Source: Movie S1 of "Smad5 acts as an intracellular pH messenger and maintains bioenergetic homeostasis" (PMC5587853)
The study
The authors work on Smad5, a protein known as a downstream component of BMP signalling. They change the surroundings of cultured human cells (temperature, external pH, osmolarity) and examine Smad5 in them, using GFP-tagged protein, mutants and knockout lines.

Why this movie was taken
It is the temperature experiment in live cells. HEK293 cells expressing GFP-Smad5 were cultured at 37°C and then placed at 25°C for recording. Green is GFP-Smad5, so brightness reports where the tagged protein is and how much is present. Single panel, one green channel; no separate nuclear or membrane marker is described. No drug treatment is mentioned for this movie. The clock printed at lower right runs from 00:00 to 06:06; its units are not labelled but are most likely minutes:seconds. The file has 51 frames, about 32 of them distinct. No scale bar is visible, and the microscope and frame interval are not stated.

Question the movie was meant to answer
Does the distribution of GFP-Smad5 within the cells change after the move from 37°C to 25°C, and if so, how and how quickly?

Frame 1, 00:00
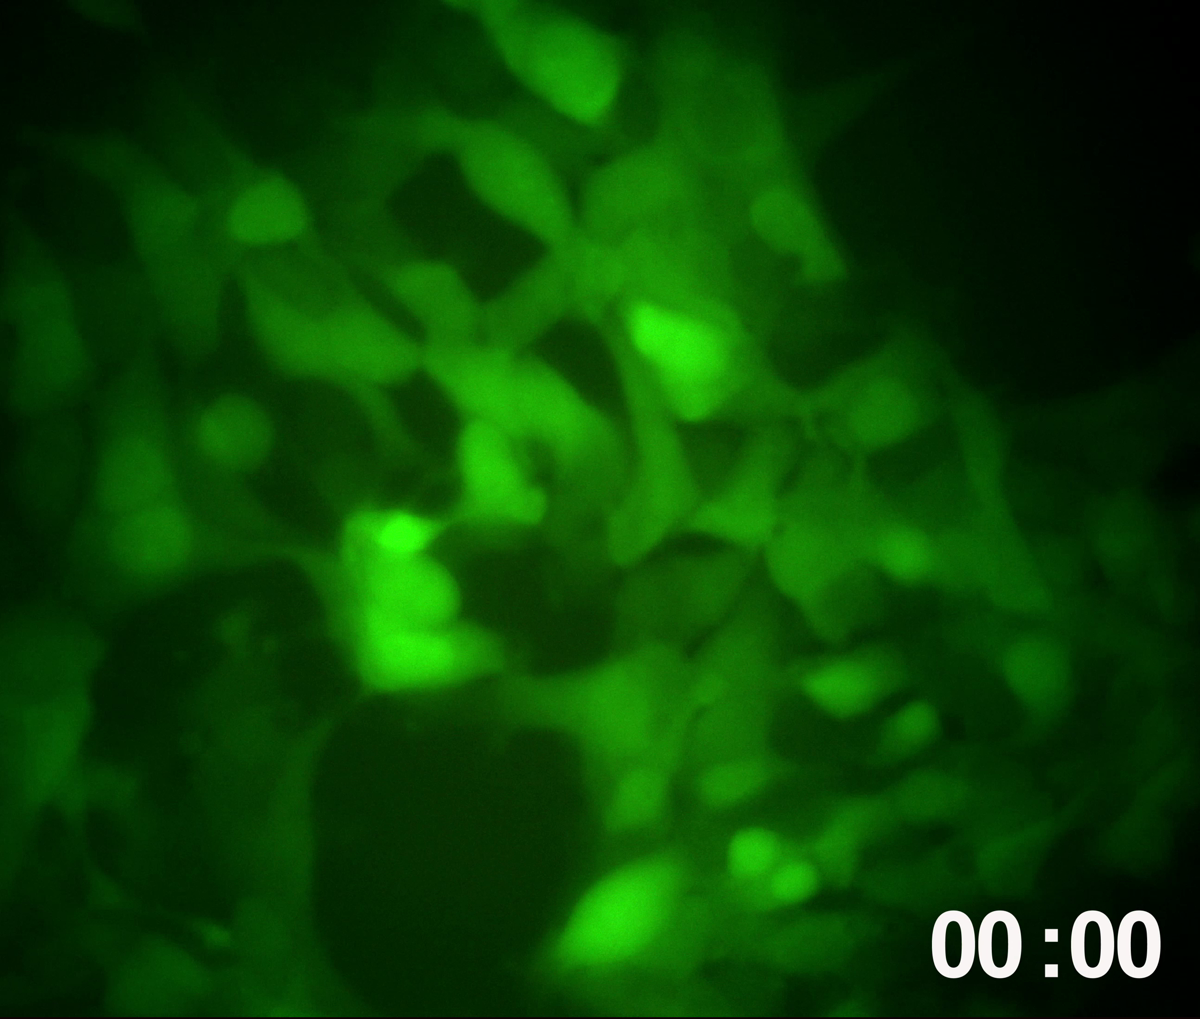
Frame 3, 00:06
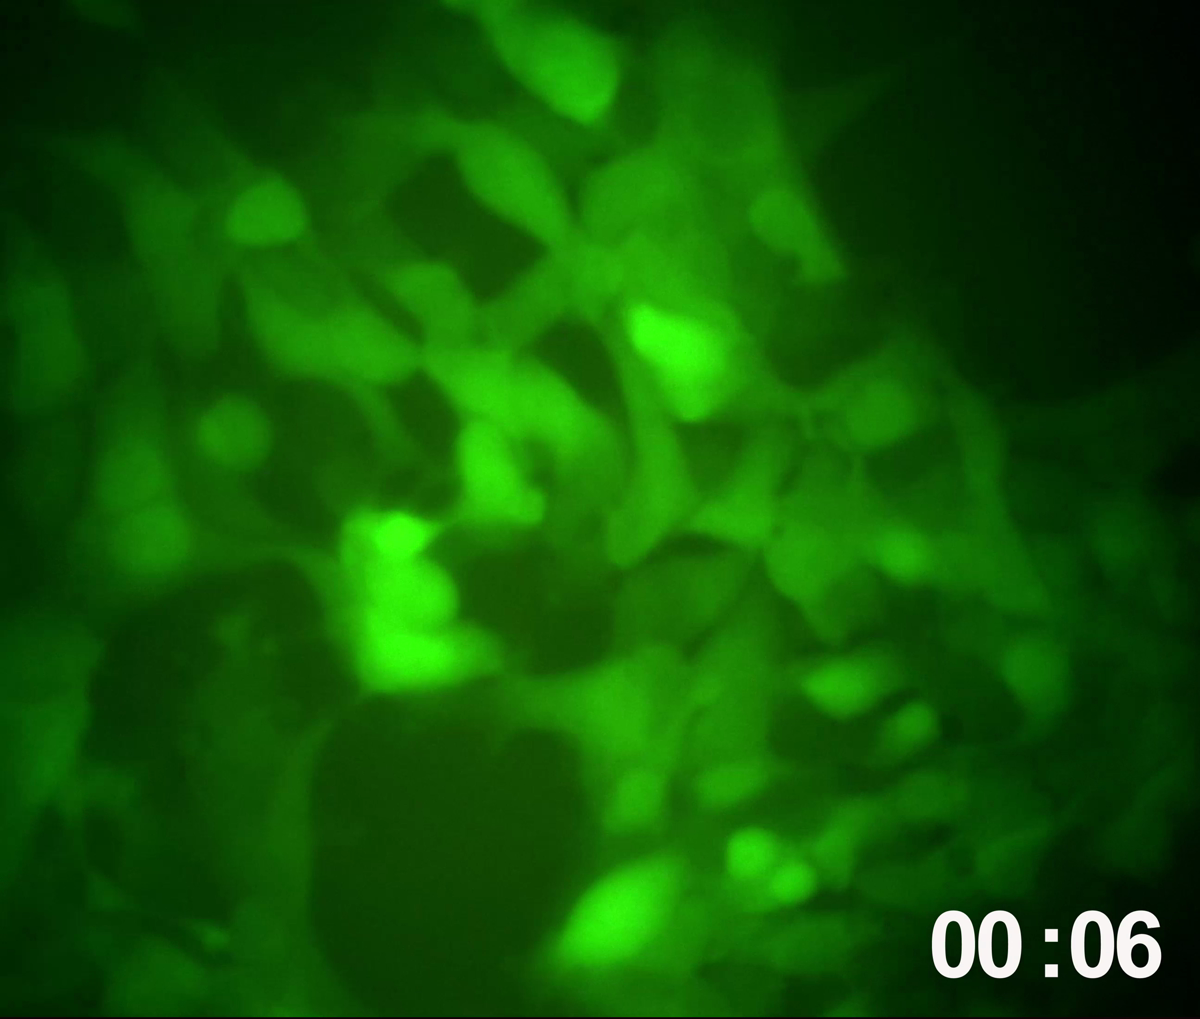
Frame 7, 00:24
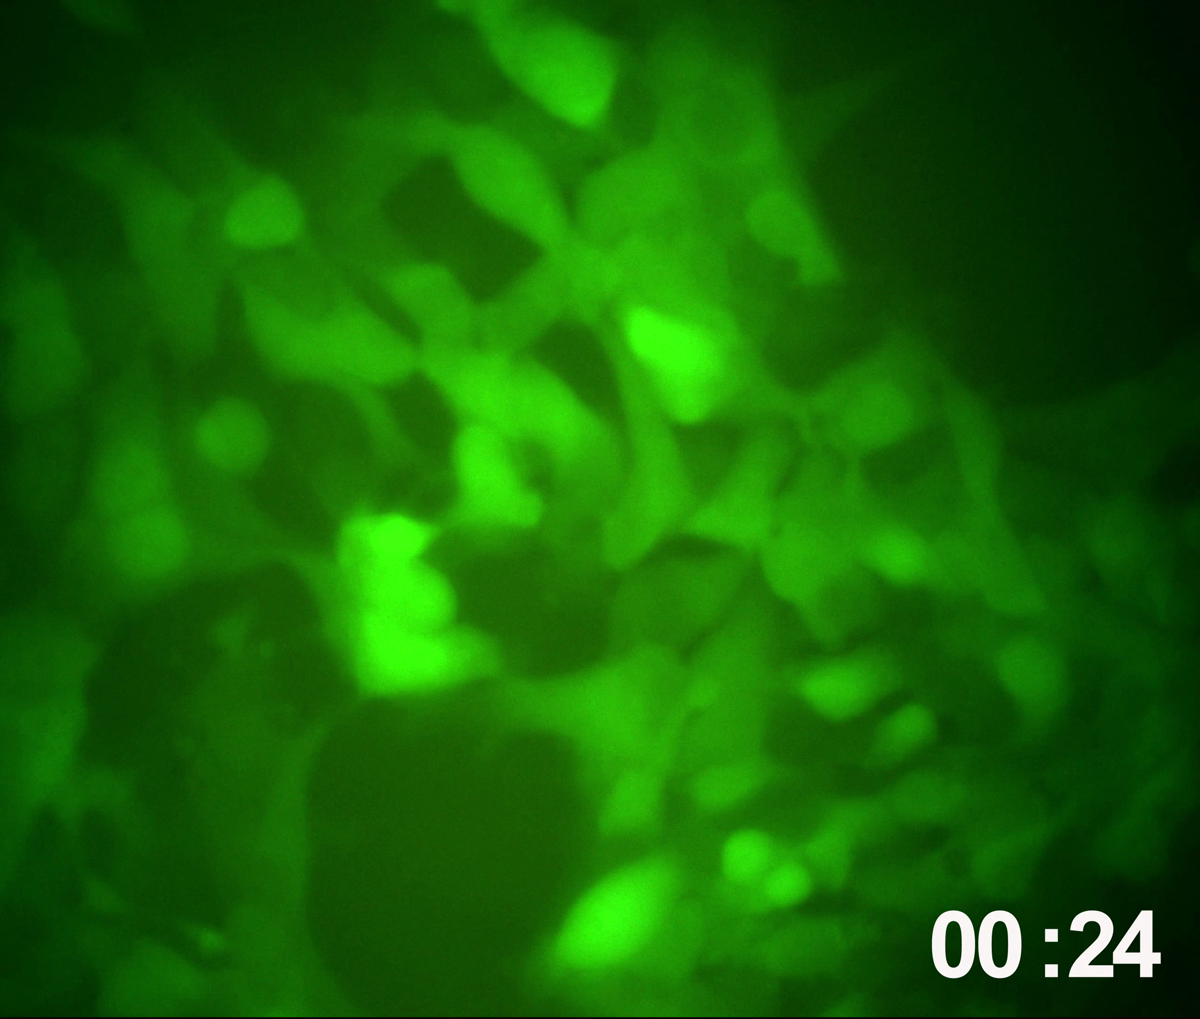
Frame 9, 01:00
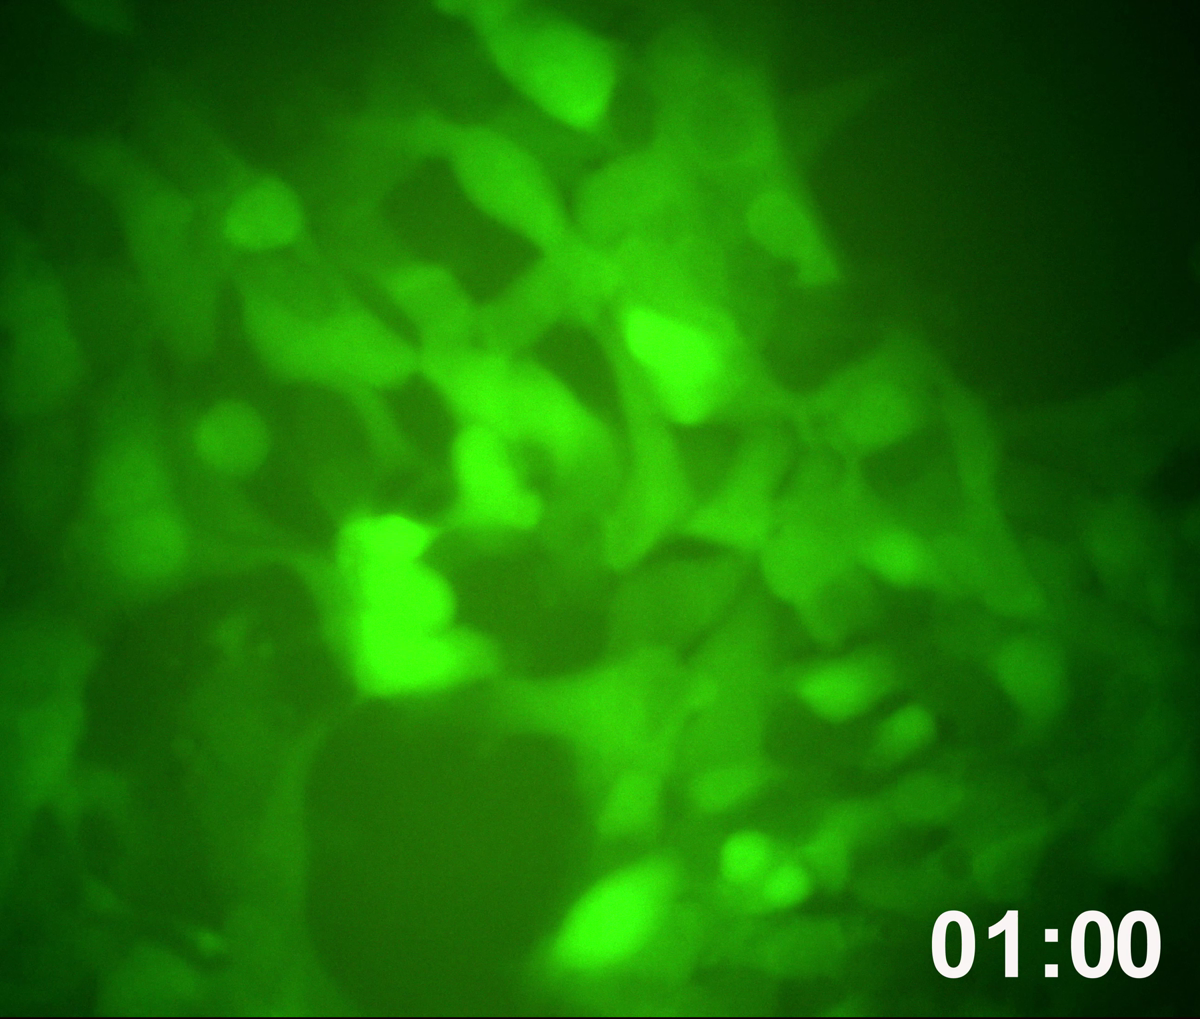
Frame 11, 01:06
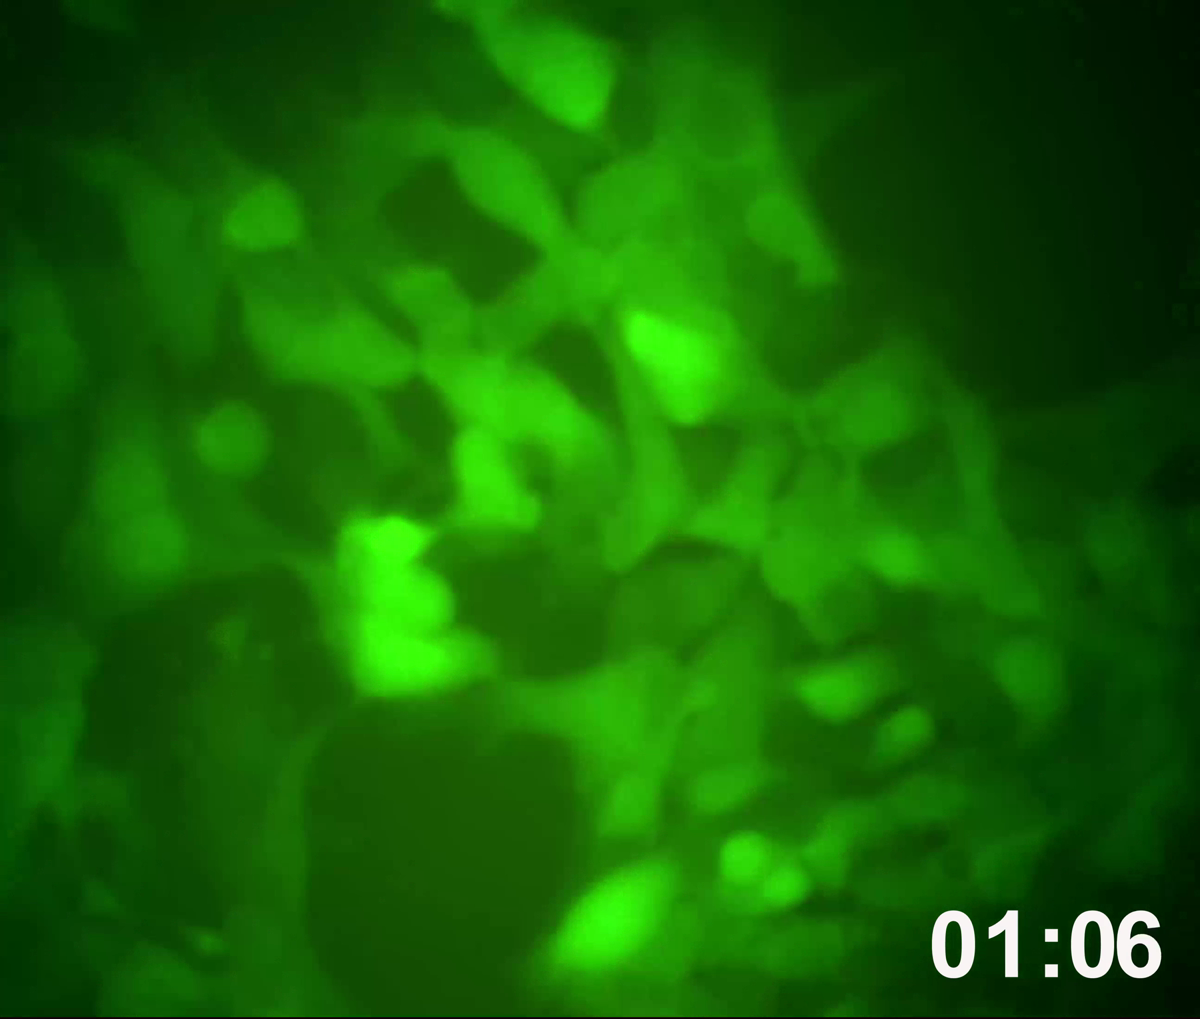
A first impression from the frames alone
The exit may be driven by pH rather than temperature itself, including loss of CO2 on the stage. Seen: a gradual, shared and uneven shift, with no abrupt step. Established: neutral pH and the pKa of imidazole groups rise on cooling, and bicarbonate medium turns alkaline if CO2 control is lost. Alkaline cytosol is already linked to Smad5 export. The background does not say whether CO2 was controlled during recording at 25°C. Inference: cooling and slow medium alkalinisation would give the same slow exit, and this movie cannot separate them.

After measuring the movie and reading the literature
Cold-driven Smad5 exit: pH yes, CO2 loss unlikely
In a cooled culture at least five of eight measured cells lose the protein Smad5 from the nucleus; the source paper already blames a rise in the cell's internal pH, while loss of CO2 from the medium, never tested in this recording, looks too slow to be the main cause.

First, what could not be tested. No movie carries a pH reading, a CO2 control or an untreated 37°C control, so the cause cannot be decided from pixels. The reader's idea contains two claims: that pH drives Smad5 out of the cold nucleus, and that escaping CO2 may be responsible.

What is seen. Five of eight hand-placed nuclei dim relative to their cytoplasm; three do not. The median ratio goes from 0.93 to 0.83 raw, or 0.86 to 0.66 after subtracting a cell-free gap. I chose nuclei that ended dark, which favours a fall. An unselected pit detector disagreed: 12 of 27 end-selected and 2 of 31 start-selected sites fell, and pits per frame dropped from 31 to 26, although it also picked gaps and did see export in the basic-pH movie, where pits rose from 21 to 39. 'Whole population' is therefore unproved here. The early frames carry haze (gap 49 to 112, then 64) and drift. The clock looks like a 30-frame-per-second playback code, so 'slow' cannot be measured.

Internal pH. This is the paper's own thesis: BCECF signal rises at 25°C, export from permeabilised cells is nearly repressed at pH 5-6 and proceeds at 7-8, charge mutants stop responding, and the Smad5 MH1 domain transfers the cold response to Smad1. A later paper relates the Smad5 ratio to calibrated cytosolic pH at 37°C.

CO2 loss. Live-imaging CO2 is not stated. Fixed 25°C cells, however, were kept in 5% CO2. Medium withdrawn from CO2 alkalinises with a 2-3 h time constant in small wells, whereas the paper's timed panel shows exit by 6-9 min; only a few per cent of the shift would have happened (inference, dish geometry unknown). With CO2 held constant, cooling dissolves more CO2 and should not alkalise bicarbonate medium (established chemistry). Against my reading, that same source says alkalinisation begins at once.

What stays open. Nobody in the material I read clamped cytosolic pH during cooling. The 25°C pH reading is dye intensity, and the genetically encoded sensor was read only at 37°C. The mutants start from shifted baselines. Fractionation used pH 6.0 buffer for 37°C and pH 7.2 for 25°C, so that blot is not clean evidence for a temperature effect. A direct temperature effect keeps about a one-in-five chance. I did not view the S2 and S5 images. The proposed pH clamp is a sound experiment, but the finding is mostly the paper's conclusion plus an artefact worry that the evidence makes unlikely.

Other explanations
1. CO2 loss as main cause: about 0.05. For: live CO2 not stated; pHe 7.25 lowers the ratio significantly (Fig 1C); medium starts to rise at once. Against: 5% CO2 at 25°C for fixed cells, 2-3 h time constant, S1D timing and GFP-Smad1 control (Smad1 control does not itself exclude pH). Untested in the movies. 
2. Temperature acts directly, without pHi rise: about 0.2. For: no clamp; the mutants start from shifted baselines and may simply be locked (Fig 2I). Against: import still works at 25°C under LMB, BCECF rise, similar response to base at 37°C. 
3. Optical (haze, focus, bleaching) as the whole effect: about 0.05 for the biology, higher for this movie alone, because the unselected detector was negative. Against: 5 of 8 nuclei fall while haze is falling; confocal S1H. Fig 1B is weaker support because its buffers differ in pH. 
4. Evaporation raising osmolarity: about 0.03, inference, untested.

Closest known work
PMC5587853 (source, opened): same claim that cold acts through cytosolic pH; no CO2 on/off test and no clamp while cooling. 
PMC12494554 (opened, passages): eGFP-Smad5 ratio related to ratiometric, nigericin-calibrated BCECF pH in HEK293FT and HeLa at 37°C; supports pH control, no cooling experiment in the passages read. 
PMC6486606 (opened, passages): medium alkalinisation after CO2 withdrawal as a general artefact, time constant 2-3 h; not Smad5 or cold. 
PMC11585160 (listed in a check, not opened). 
Left as new: only the untested suggestion that CO2 loss contributed to this recording; no new phenomenon.

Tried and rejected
Contrast index over all dark and bright sites: did not separate nuclei from gaps in the main movie and went the wrong way at dark sites. Automatic pits: negative in the main movie (12 of 27, 2 of 31), positive in S2 on count and end-selection, ambiguous in S3. Clock as minutes:seconds rejected. Searches for temperature-dependent pHi or cold-driven export gave nothing relevant, and one on CO2-free imaging gave nothing used (28); a limited search.

